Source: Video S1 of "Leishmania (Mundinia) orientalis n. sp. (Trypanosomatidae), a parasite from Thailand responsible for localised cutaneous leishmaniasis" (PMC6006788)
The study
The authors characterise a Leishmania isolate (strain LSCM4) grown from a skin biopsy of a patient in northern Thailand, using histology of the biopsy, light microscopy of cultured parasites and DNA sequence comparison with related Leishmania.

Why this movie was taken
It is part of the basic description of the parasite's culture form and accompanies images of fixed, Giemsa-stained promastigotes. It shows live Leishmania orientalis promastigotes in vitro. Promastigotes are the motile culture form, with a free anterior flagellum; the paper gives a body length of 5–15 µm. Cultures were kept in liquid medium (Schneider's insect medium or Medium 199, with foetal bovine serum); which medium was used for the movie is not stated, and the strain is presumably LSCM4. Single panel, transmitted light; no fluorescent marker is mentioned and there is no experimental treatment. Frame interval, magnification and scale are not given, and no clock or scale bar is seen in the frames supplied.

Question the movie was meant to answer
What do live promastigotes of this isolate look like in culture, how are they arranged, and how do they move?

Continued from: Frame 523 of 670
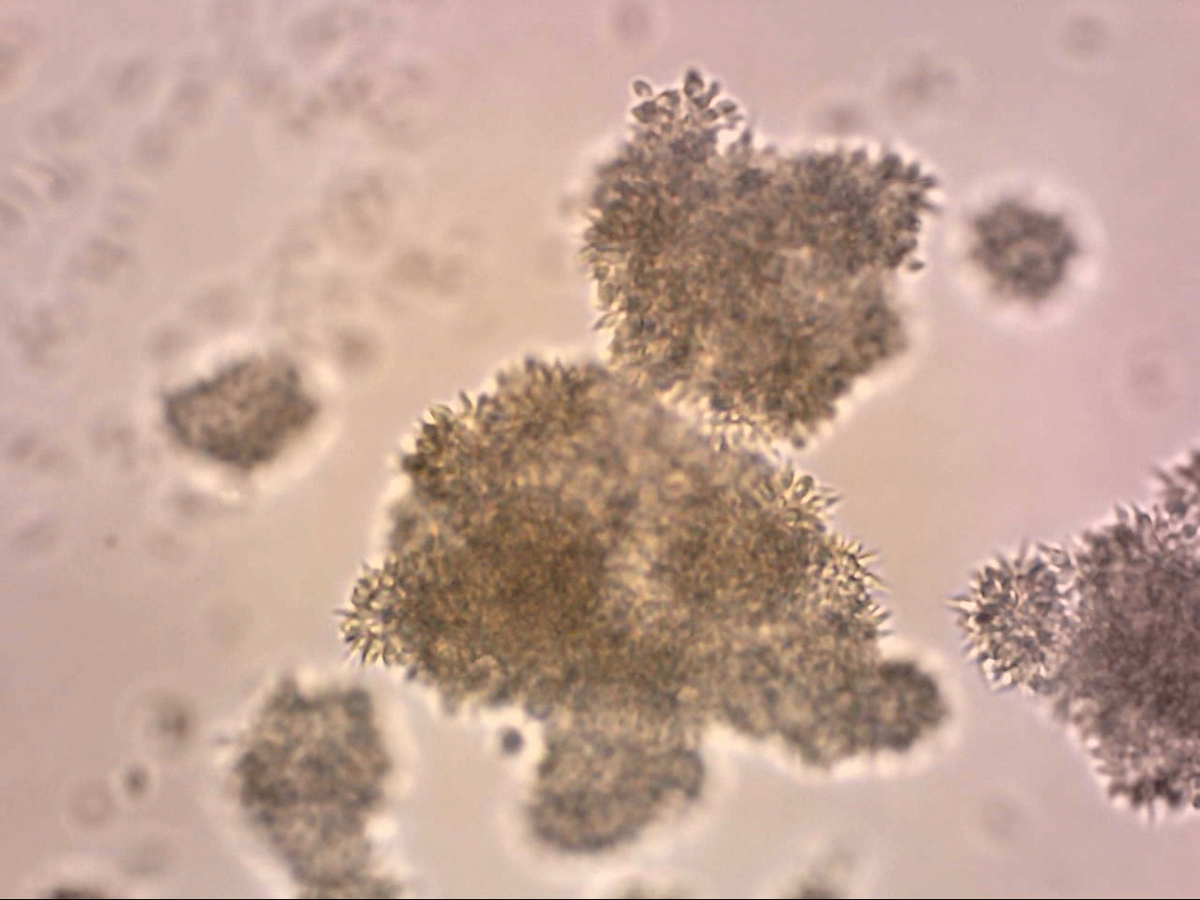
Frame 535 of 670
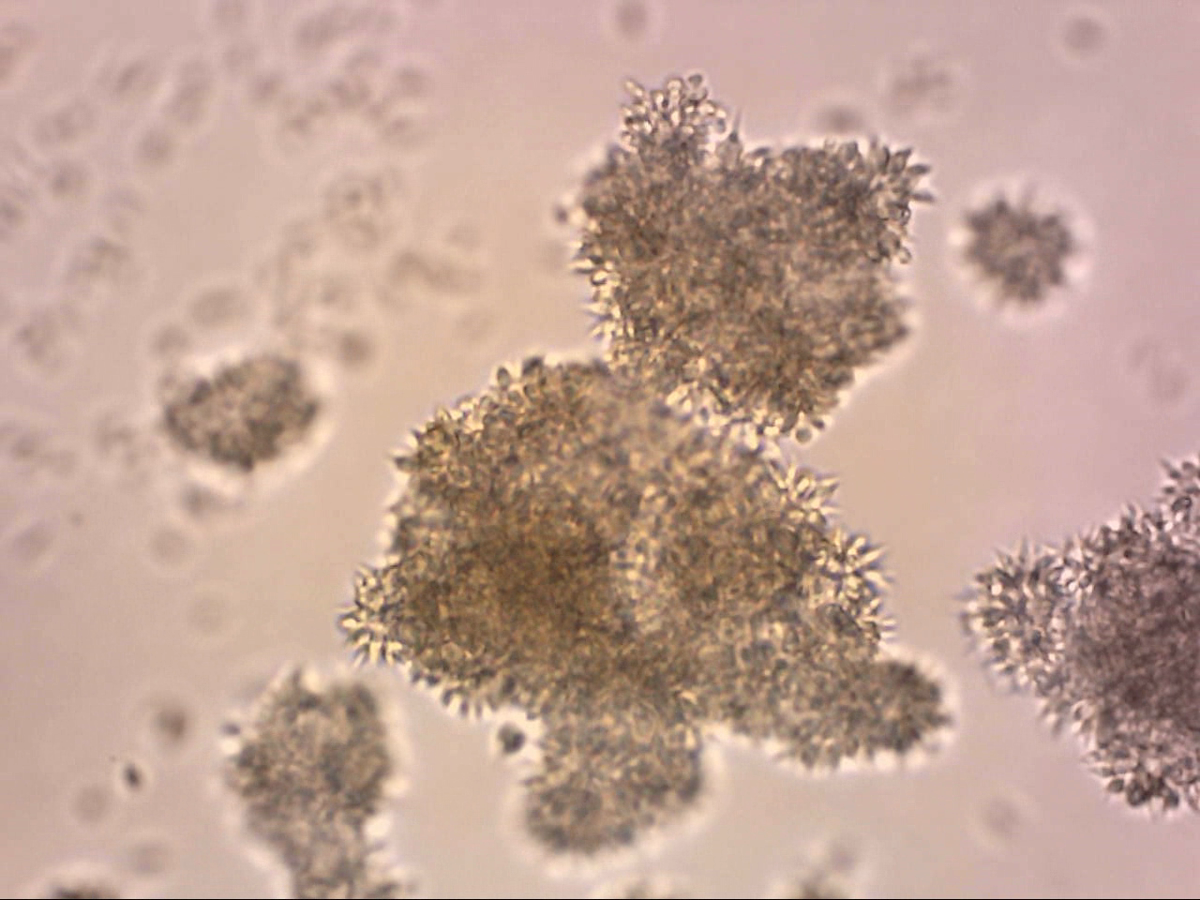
The promastigotes stay anchored in their groups, and the isolated rosette beside the upper mass shows this well. Its compact, rounded outline gradually regains a rim of outward points as the focus descends. The return of this spiky edge supports the earlier view that the rosette had not shrunk or pulled its cells in. Bodies also resolve along the central mass's lower lobe and left shoulder, extending the same outward packing to lower levels.

At the upper mass's far corner, the dark round profile on the edge turns into a pale-centred, petal-like body without leaving its place, so it was probably a defocused promastigote. The mass's top lobe shifts slightly sideways while the central mass's left tip holds still, consistent with a flexible contact; flow, flagellar beating or focus could contribute.

The faint particle continues drifting away, so the medium still moves past the groups. The cell in the notch loses its round disc and begins to show an irregular, granular outline in the same place, as expected of the teardrop-shaped promastigote coming back toward focus. No promastigote visibly joins or leaves.

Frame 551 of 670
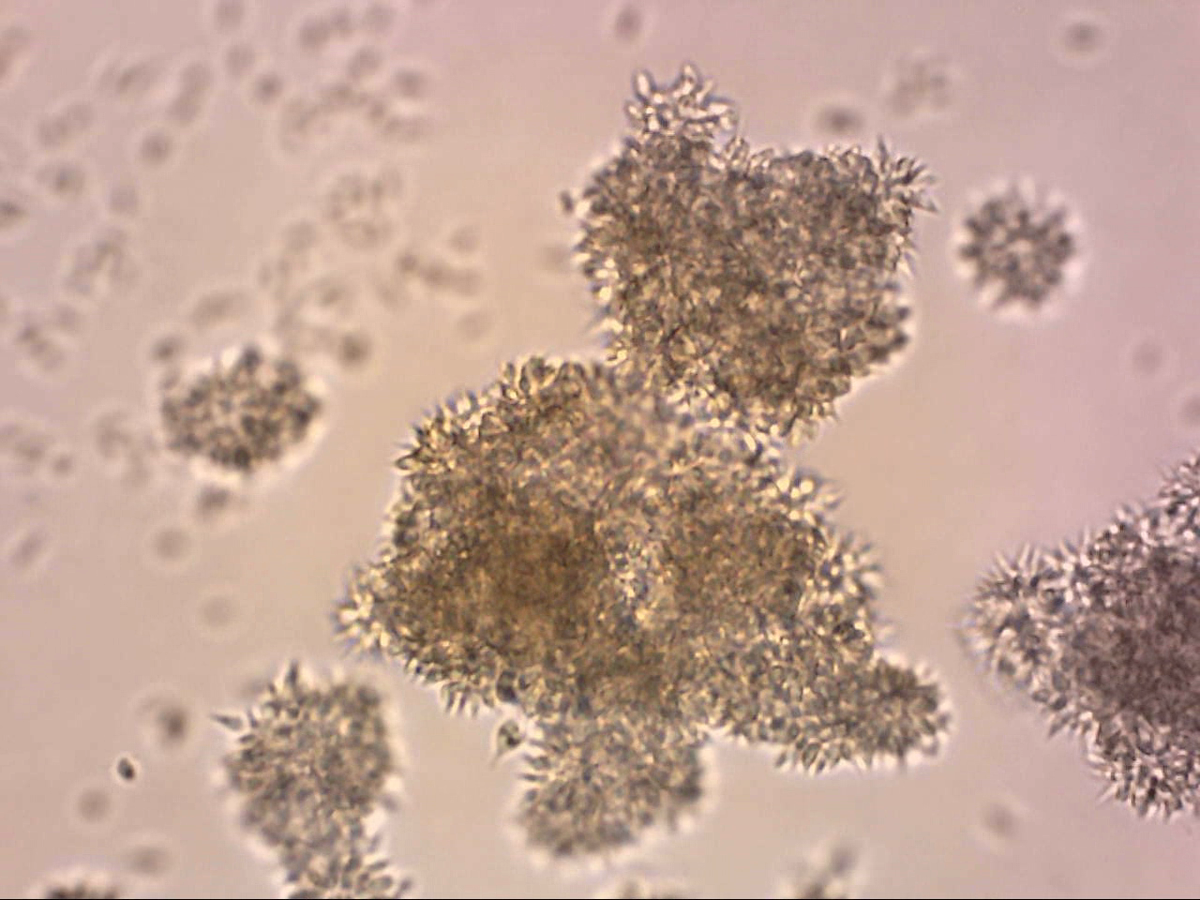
The lower parts of the culture are organised like the upper ones, with promastigotes packed side by side and pointing outward. As the focus keeps descending, the lower-left mass changes most: its smooth edge opens progressively into a fringe of pointed bodies, one of them a slender spindle jutting well beyond its neighbours. The isolated rosette and left-hand rosette separate into distinct cells at the same time, while the central mass's left tip and right flank soften, placing these small groups lower than those rims.

The cell in the notch resolves late into the same pale-centred teardrop seen before, its narrow end pointing away from the mass. Its broad end faces the mass, as in the outward-tapering bodies of the rosettes, so it may be attached near its flagellum; whether a flagellum leaves either end is unclear.

The upper lobe's cells broaden into petals, with focus and tilting both possible causes. All groups hold position, and no promastigote visibly joins or leaves, so adhesion persists, with no clear sign of swimming.

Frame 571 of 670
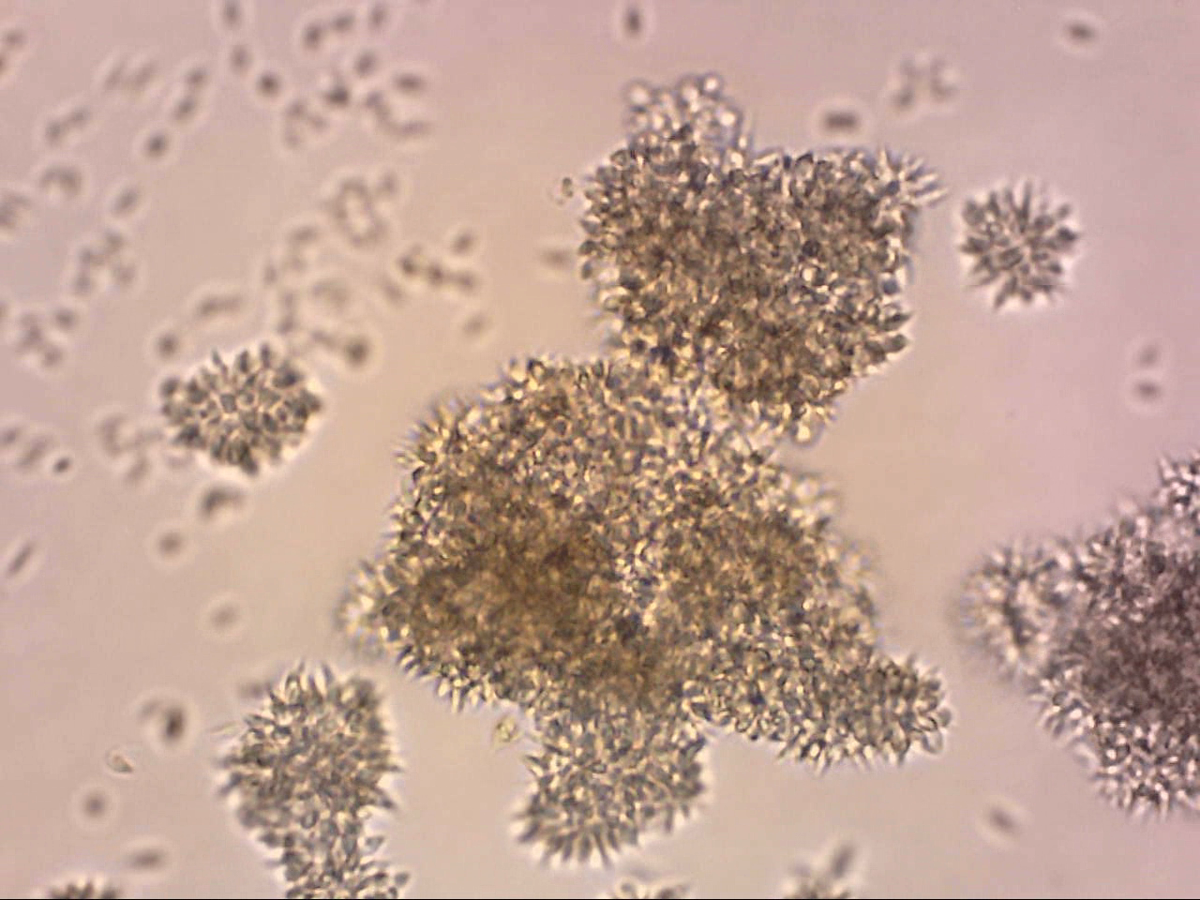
The small rosettes and the dispersed promastigotes share the lower part of the culture, while the large masses' most exposed lobes sit higher. As the focus nears the settled layer, the isolated rosette opens progressively into a star of separate spindle-shaped bodies, and the left-hand rosette and lower-left mass show individual pointed cells. The star's return strengthens the case that its compact phase was a view of its upper part, not a pulling-in of cells. Meanwhile the upper lobe's petals become blurred, bead-like profiles, and the central mass's left tip and right flank soften, probably by defocus rather than rounding up.

The teardrop-shaped cell in the notch turns pale while settled cells sharpen, which fits its being held beside the mass above the substrate. The spindle jutting from the lower-left mass fades likewise, with no sign that it detached.

Settled cells regain their oval outlines largely in place. No promastigote visibly joins or leaves a group.

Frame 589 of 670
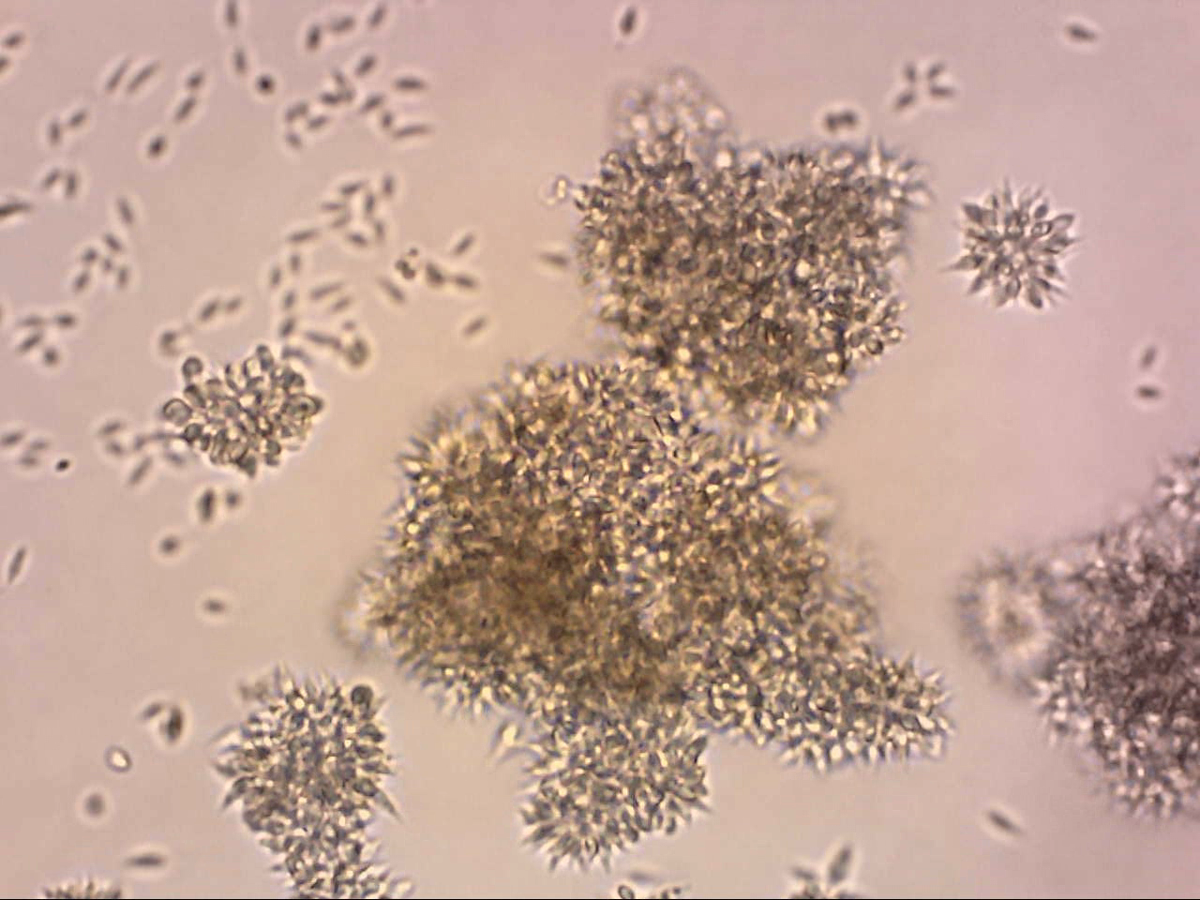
The settled layer returns largely unchanged, so most dispersed promastigotes have stayed put, attached or beating too weakly to swim. As focus reaches them, their blurred ovals narrow into spindles, and the petal-like quartet reappears as four separate bodies around a common point, its cells still associated after this long.

The isolated rosette opens further into a star of slender bodies with tapering outer ends. The left-hand rosette differs: several rim cells show rounded, dark-edged outlines, and so do a few free cells beside it. Because neighbouring spindles are sharp, some of these cells are probably genuinely plump or rounded, though end-on views or slight height differences could mimic this. Body shape therefore seems to vary within the culture, for reasons the movie cannot show.

The upper mass's top lobe and the right-hand lobe fade to pale outlines, confirming that they lie well above the substrate. The upper mass edges slightly sideways while the central mass's left tip holds still, again suggesting a flexible contact. No group visibly gains or loses cells.

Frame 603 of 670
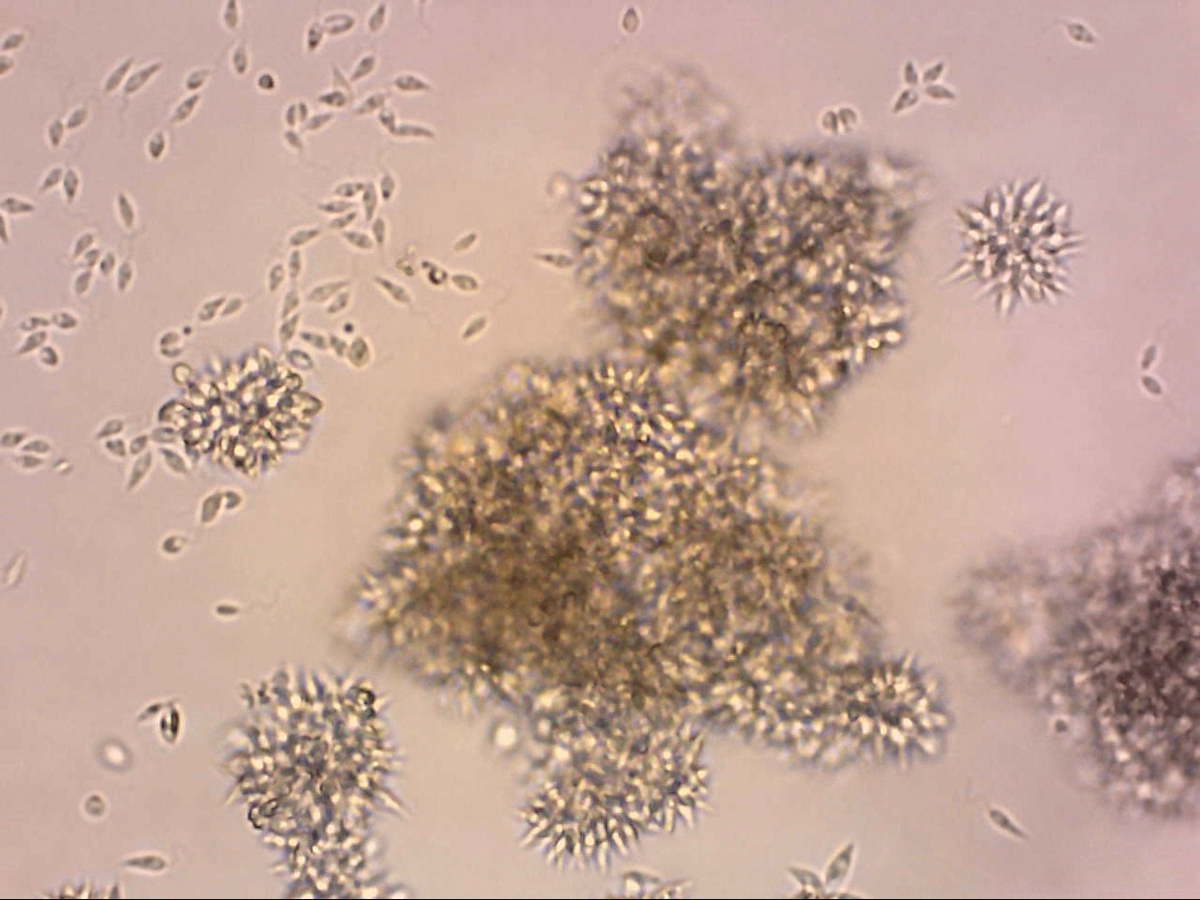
The settled promastigotes still have their flagella, so the early loss of flagella from view was optical, as suspected. As focus reaches their layer, thin threads reappear on several free cells and bodies sharpen into spindles and teardrops, mostly in place. The small cell between the left-hand rosette and the lower-left mass again shows a flagellum longer than its body, thrown into bends that change between frames while the body rocks. It is thus beating without getting anywhere, as expected if the flagellum is held. Most neighbouring flagellated cells keep still, so attachment or weak beating, not loss of flagella, keeps this layer in place.

The dark body beside the quartet resolves into two plump cells lying side by side. They could be daughters still associated after division, or adhering neighbours. A few plump cells near the left-hand rosette stay broad in sharp focus, strengthening the case for real variation in shape.

The central mass's low arm, facing the right-hand mass, now ends in a star of radiating bodies, extending rosette-like packing to this level. Higher masses blur without moving appreciably, and no promastigote visibly joins or leaves.

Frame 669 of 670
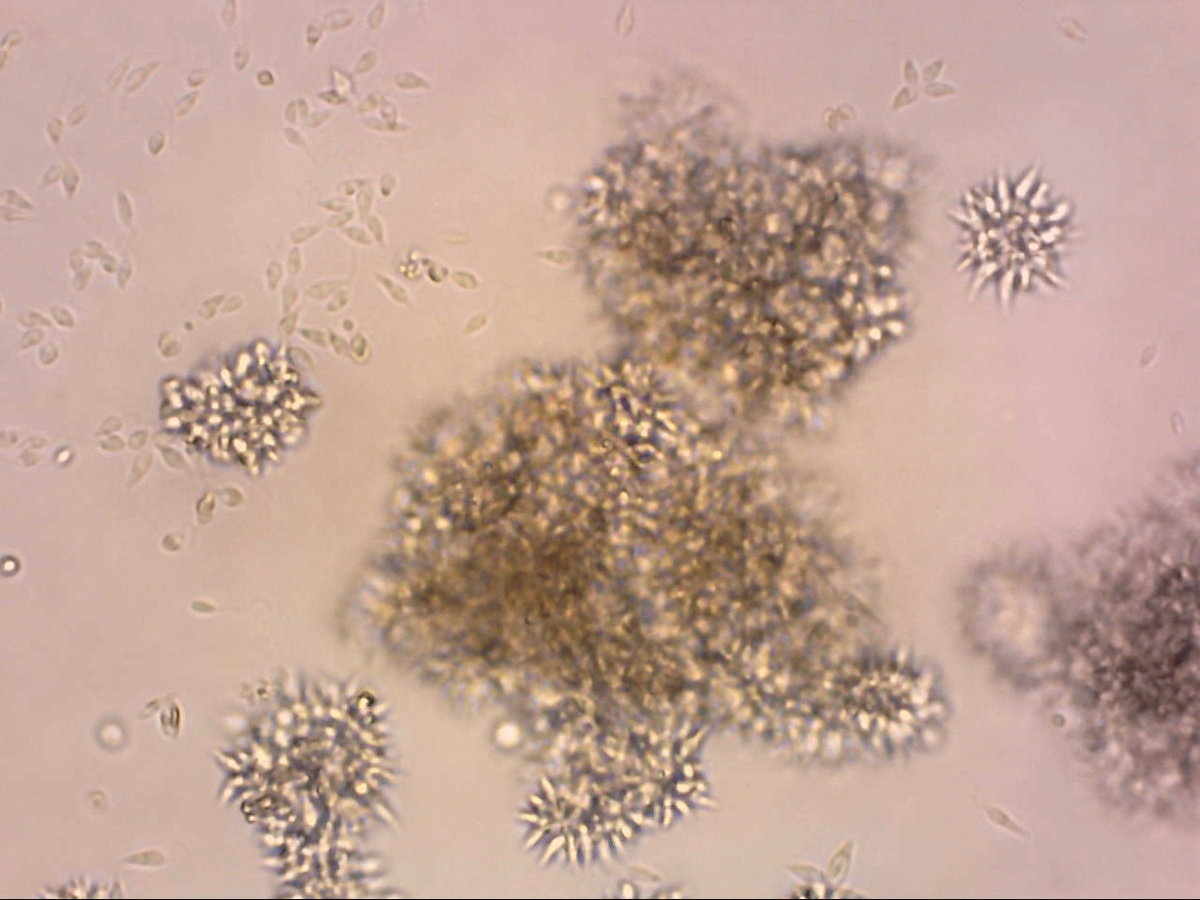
The culture ends as it began, with cohesive rosettes among largely stationary promastigotes, and a few free cells show how flagella work without carrying them away. The small long-flagellated cell between the left-hand rosette and the lower-left mass swings back and forth through more than a right angle as its flagellum bends, shifting by less than about a body length each way. It ends within half a body length of its position in the first frame, so it is probably tethered by its flagellum rather than drifting off. Below the isolated rosette, the lower cell of the pair stays beside its neighbour for most of the interval and then moves more than a body length away. Beneath the left-hand rosette, the plump cell again parts from its rounded neighbour, meets it and parts again.

At the culture's far left, an elongated profile becomes a compact, dark-rimmed ring, lengthens again and returns to a ring. This reversal shows a body tipping end-on and back, not a cell rounding up.

Most settled cells pale in place while the isolated rosette shifts slightly and stays crisp; this is focus, not loss of cells. The central mass's shoulder again shows radiating bodies. No group visibly merges or breaks up, so adhesion lasts through the movie, but how the aggregates formed is not shown.

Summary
Leishmania promastigotes each carry one anterior flagellum, and in this culture they live either as dispersed cells or as cohesive rosettes and larger masses. In the opening frames (1–85), bodies radiate from the aggregates and re-angle within them. Most free spindles and teardrops stay put, but a few rock or shuttle as their flagella bend. Between about frames 107 and 201 one promastigote swims a loop around the open water beside the right-hand mass. From about frame 129 to 441 the focus climbs, showing that the masses are many layers deep and built from radially packed lobes, with dispersed cells settled below. The upper mass sways against the central one around frames 317–389, suggesting separate groups in contact. Particles and a flagellated cell drift slowly past (frames 419–523). The focus then descends, and by frames 589–669 much of the settled layer returns in place, including the petal-like quartet. The isolated rosette remains intact but has slid about a third of its width toward the upper mass, and the central mass's lower lobe has crept about half a body length the same way. Elapsed time is unknown because no frame interval is given.

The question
The movie answers most of this. Form and arrangement are clear: free promastigotes are mostly spindle- or teardrop-shaped, some plumper, with thin flagella (frames 1, 603, 669). They occur singly, in small clusters, in rosettes and in multilayered masses (frames 1, 273, 535, 669). Body length cannot be measured without a scale.

Movement takes four forms. Most settled cells barely move. A few beat in place: a small cell's flagellum changes its bends while the body swings through more than a right angle and returns (frames 1–97, 597–669), and the lower cell of a pair makes an out-and-back trip (frames 85–129). At least one cell swims freely, at about a body length every three to five frames, several times faster than the drift and partly against it (frames 107–201). A second fast body (frames 391–421) is probably another. Finally, some cells are carried: a slender promastigote drifts body-first with its flagellum trailing (frames 423–507). Beat frequency and wave direction cannot be read. The movie does not show how aggregates form, and focus changes hide free cells for much of it, so swimming is probably undercounted.

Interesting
First, rosette promastigotes probably point their flagella inward. At the focus where free cells show flagella, none is seen projecting from the isolated rosette's rim (frames 1, 669). This suggests flagellar adhesion, and free cells that beat without travelling show that a held flagellum can stay active; confidence is moderate. Labelling flagella and imaging in three dimensions would test it.

Second, the isolated rosette travels intact in the direction of the drifting particles while the nearby quartet stays put (frames 1–669). Cohesion between its cells therefore outlasts its grip on the substrate, and drifting rosettes could meet and enlarge masses. The displacement is clear, but its cause and the merging are speculative. Compare live and immobilised rosettes under controlled flow, and mix differently labelled cultures to separate merging from clonal growth.

Third, plump and slender cells coexist in the settled layer (frames 589–603). They could be different growth or developmental stages, dividing cells or stressed cells; confidence is low to moderate because tilt can mimic plumpness. Sampling across the growth curve with DNA and kinetoplast staining, stage markers and viability dye would distinguish these.

